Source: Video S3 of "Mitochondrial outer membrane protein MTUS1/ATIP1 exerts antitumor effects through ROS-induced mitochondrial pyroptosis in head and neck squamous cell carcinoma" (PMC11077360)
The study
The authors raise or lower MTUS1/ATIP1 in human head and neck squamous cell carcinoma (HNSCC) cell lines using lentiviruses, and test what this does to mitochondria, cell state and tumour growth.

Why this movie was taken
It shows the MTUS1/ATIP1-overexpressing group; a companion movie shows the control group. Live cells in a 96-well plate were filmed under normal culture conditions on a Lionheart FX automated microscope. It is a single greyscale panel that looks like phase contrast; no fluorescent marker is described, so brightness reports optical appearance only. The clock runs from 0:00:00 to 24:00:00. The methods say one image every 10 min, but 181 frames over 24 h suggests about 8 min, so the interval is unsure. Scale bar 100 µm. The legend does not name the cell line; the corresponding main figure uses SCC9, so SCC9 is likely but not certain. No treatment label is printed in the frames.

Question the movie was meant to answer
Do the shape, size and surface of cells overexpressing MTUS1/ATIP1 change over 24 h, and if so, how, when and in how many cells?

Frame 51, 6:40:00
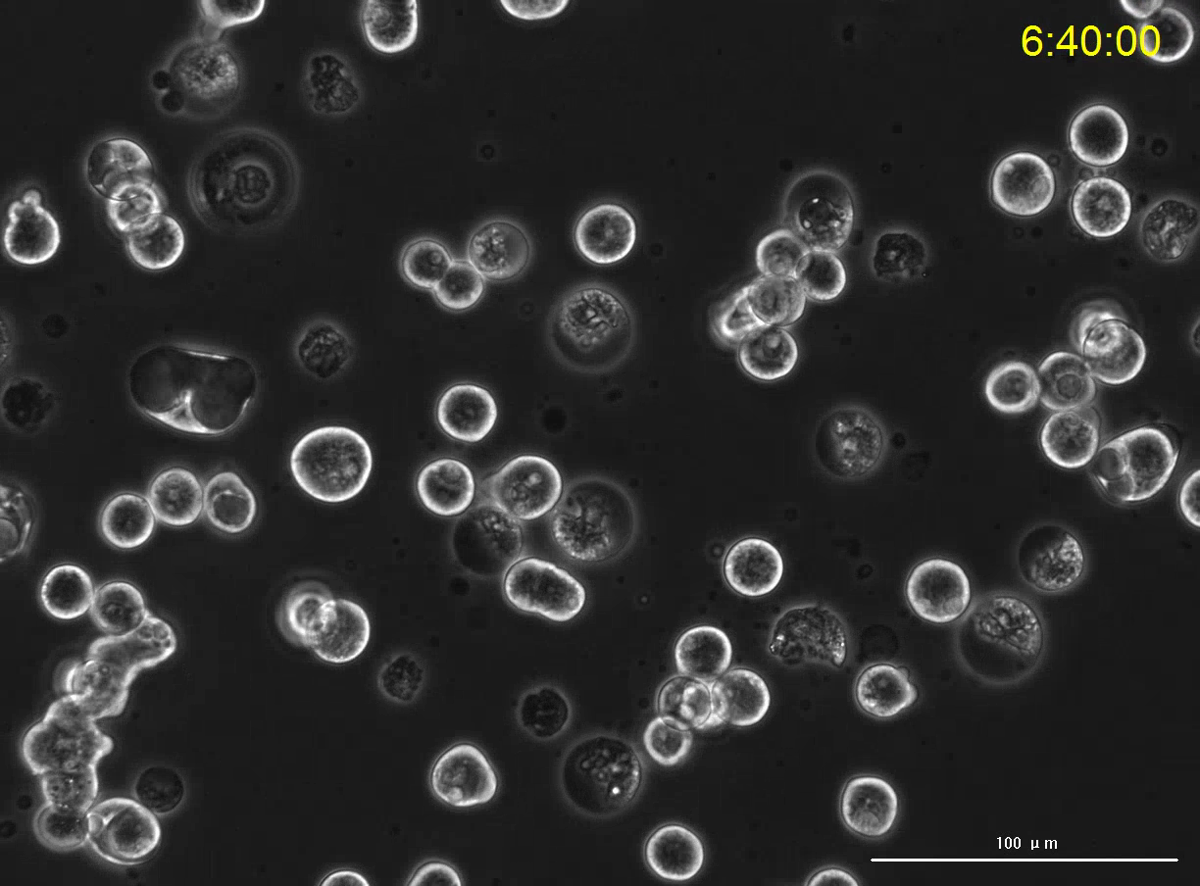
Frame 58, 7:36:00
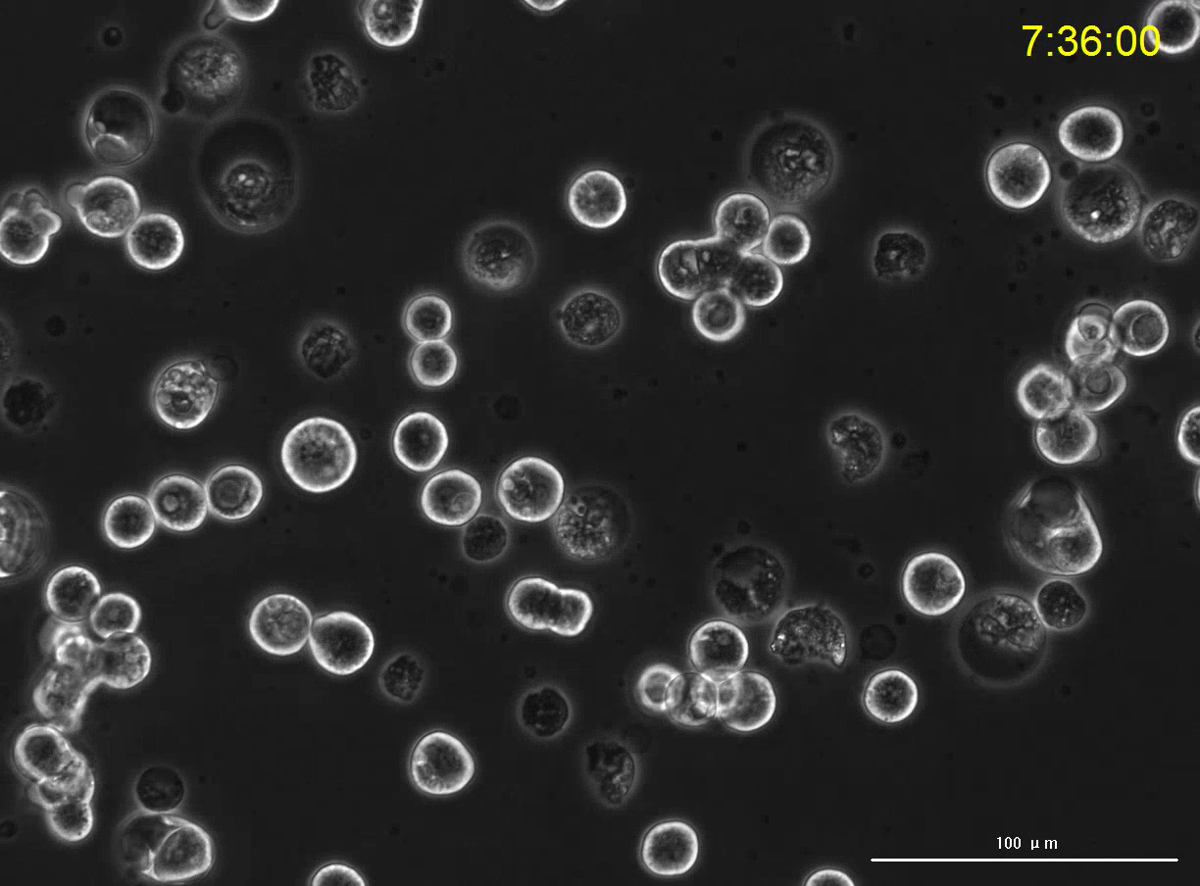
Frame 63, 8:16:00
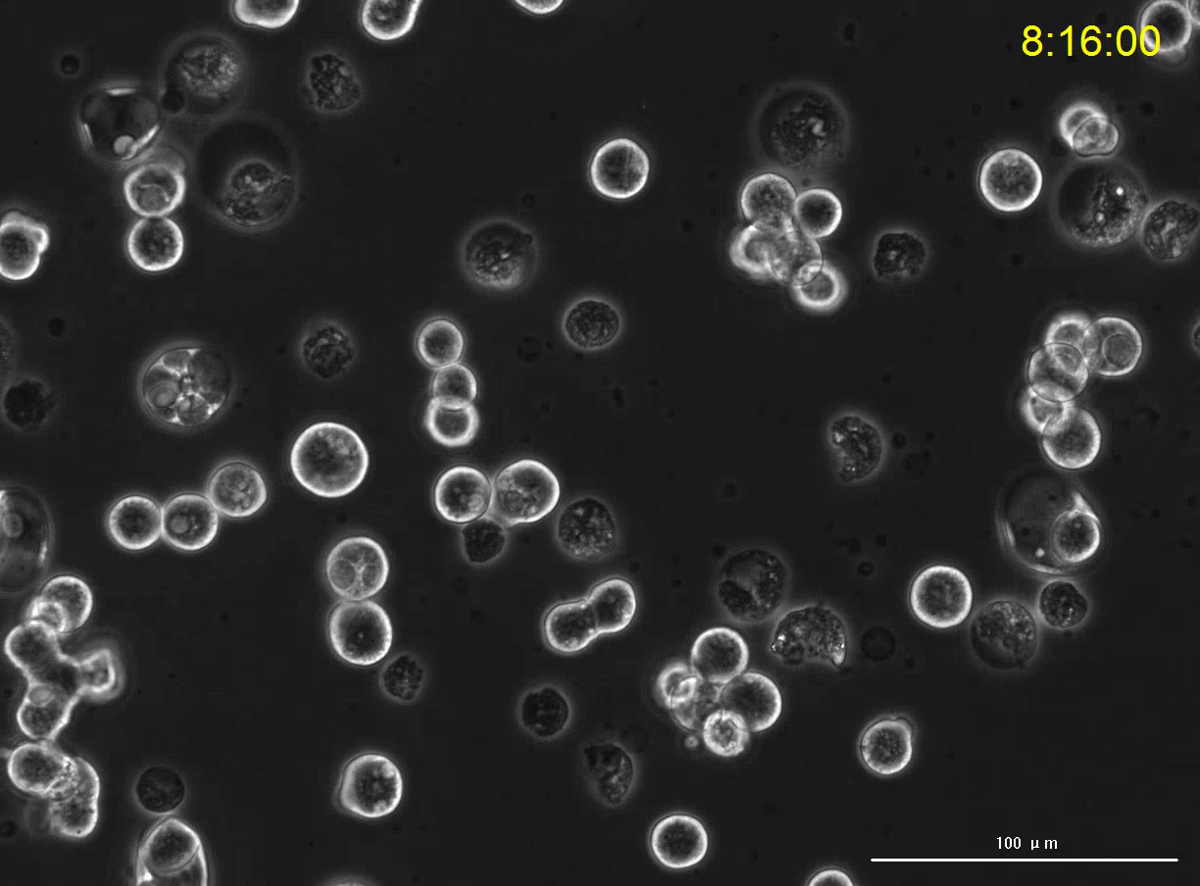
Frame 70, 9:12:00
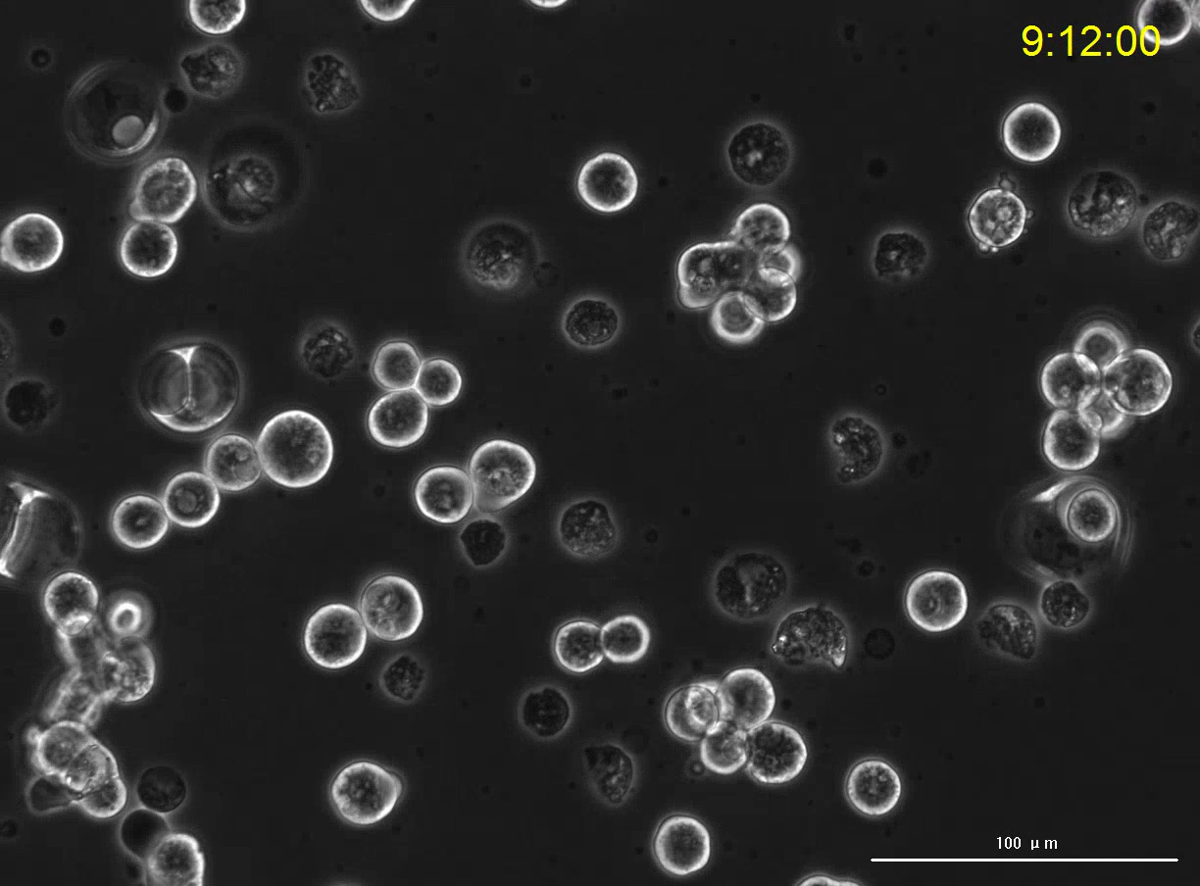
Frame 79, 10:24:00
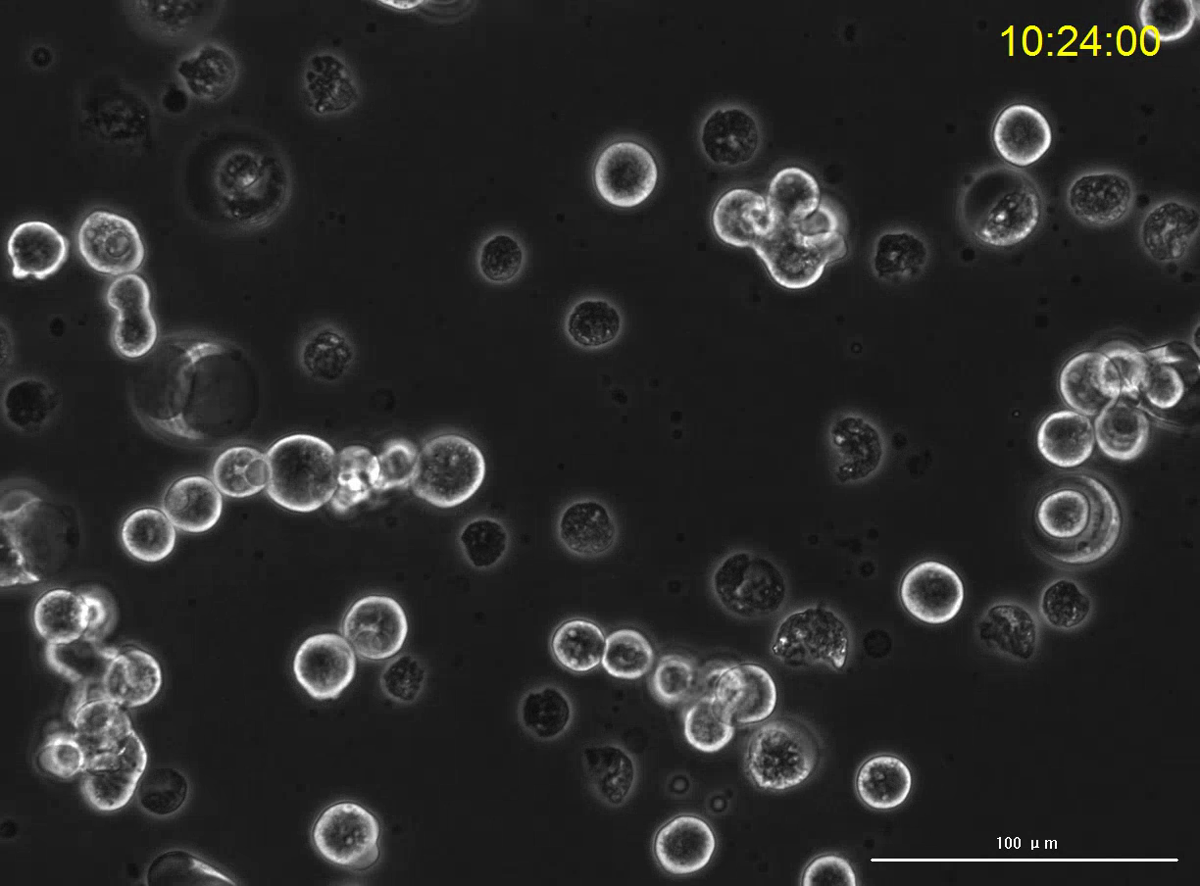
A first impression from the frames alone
Vesicle shedding, shrinkage and a smooth refractile interval come before delayed ballooning and lysis. Seen: cells become rough and blebbed, are ringed by small vesicles, end smaller but smooth and refractile, then turn granular, balloon and collapse to a remnant, usually one to three hours after shedding. The lower-right cell shows the full order: blebbed at 21:20, vesicles by 21:44, smooth and about 17 µm at 22:16, granular and about 25 µm at 22:40, remnant at 23:04. The notes record this order in more than a dozen cells. Known: ESCRT-III can shed gasdermin-damaged membrane (PMC9592600), and caspase-3 can cleave gasdermin E and turn apoptosis lytic (PMC7595122). Inference: the quiet interval is either a temporary repair that later fails or an apoptotic stage before a lytic switch. The authors' pyroptosis label does not by itself explain a smooth, sealed-looking pause this long.

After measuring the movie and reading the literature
Dying cells shed sacs, pause, then burst
In this movie 15 followed cancer cells made to overproduce ATIP1 threw off membrane sacs, stayed round for roughly one to three hours, then swelled and burst, which fits the known order of apoptosis followed by secondary lysis.

Two tests that the finding needs are missing. No membrane dye was present, so a sealed interval cannot be shown. No forward census was made, so I cannot say how often shedding leads to death: the fifteen cells were mostly found by tracing back from lysis, and many of the roughly forty final corpses could not be traced. One merged body lysed without clear shedding.

Within those limits the order is real. Fifteen of fifteen followed cells blebbed or shed, stayed rounded, then swelled and faded. The interval was 56-184 minutes, median 88, read by eye at 8-minute sampling. Four isolated cells were present in every frame, which excludes substitution for them. All four shrank, from 21-22 to 17.5-20 micrometres.

Several measurements complicate a quiet, smooth pause. One crowded cell, J, did not clearly shrink. A, B, F, H and M slowly re-enlarged during the interval. Compared with healthy cells, the four clean cells were coarser inside and no brighter at the rim. Compared with the blebbing stage, however, texture fell in B, D, K and L and rims recovered in B, D and K, as the first reader said; F coarsened steadily. Ordinary retracting blebs were survivable. The single control movie showed no such event at two-hourly sampling, but has about a quarter of the cells, and they spread.

Apoptosis followed by secondary lysis explains this best. The paper shows caspase-9, caspase-3 and gasdermin-E cleavage, LDH release and partial rescue by inhibitors, all at population level, and itself suggests secondary necrosis after apoptosis. Rogers and colleagues filmed blebbing followed by gasdermin-E-dependent ballooning in macrophages. Which molecule bursts these particular cells is untested.

Failed repair is less likely but not excluded. Partial recovery of rim and texture favours it. Against it, two shed sacs stayed phase-bright for about an hour, so they did not look perforated when released, though small repair vesicles would be invisible. In four of four measured pairs the sac faded before, or began fading before, its parent swelled. That is too few for a shared clock, and apoptotic bodies are known to lyse.

Figure 3 was viewed; Figures S3A, 4, 5D, 6E and 9 were not viewed as images because the budget was spent. What remains new is only a per-cell interval in this model. The phenomenon is established and the authors anticipate it, so interest is low.

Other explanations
1. Temporary membrane repair (ESCRT-III) that later fails: about 0.10. For: material is shed, lysis is delayed, and rims and texture partly recover after blebbing in B, D and K (texture only in L). Against: 0 of 15 followed cells recover (but this set was selected through lysis); sacs of N and L stayed phase-bright for roughly 55-65 min, so did not look leaky when shed. Small repair vesicles are below resolution. Not testable without a dye.

2. Primary pyroptosis with no apoptotic stage: about 0.04. Against: shrinkage in 4 of 4 clean cells and a long rounded interval.

3. Drift-in cells or focus change: below 0.01 for A, B, D, F; higher for crowded J, G, E.

4. Upstream trigger other than ATIP1 itself (failed attachment, lentivirus, density): open. Cells in this field never spread; controls do, at about a quarter of the density. Does not change the order of events.

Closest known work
Nearest: PMC5216131 (opened in passages), Rogers 2017. Time-lapse of etoposide-treated macrophages: blebbing first, then ballooning when DFNA5/GSDME is present; without it, blebbing and apoptotic bodies only. Same order and pathway. Differs in cell type and trigger; no per-cell interval in the passages I read. Left as new here: only the per-cell interval in this HNSCC model.

PMC8720079 (opened in passages): GSDME speeds permeabilisation in apoptosis-driven secondary necrosis, with a sublytic phase before DNA-dye entry; flow cytometry and dextrans.

PMC6288192 (opened in passages): apoptotic disassembly without GSDME limiting it (Jurkat, THP-1).

PMC12401683 (opened in passages): apoptotic bodies form before secondary necrosis and lyse, with NINJ1 assembled on them; closest to the fading sacs.

PMC9592600 (opened in passages): ESCRT-III repair limits delivered GSDMD pyroptosis in 4T1 cells; not GSDME after apoptosis.

PMC12697764 (abstract opening only): secondary necrosis can occur without GSDME.

PMC7595122, cited by the first reader, was not opened.

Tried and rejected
Automated dating of corpses by local correlation ran late because passing cells broke the match; onsets were then read by eye. A tracker failed on empty cores and lost cells and was rewritten. Sizes of C, J, N, K, L, O lack a clean baseline or include neighbours and sacs. The region at frames 46-53 in my first crop showed no shedding by the cluster itself; the event is cell D just above it. The lower-centre group at frames 112-130 is crowded and was not counted. Whether shedding cells die more often than non-shedding cells was not tested: that needs a forward census. My first statement that the interior simply stays coarse was too strong and is narrowed here.

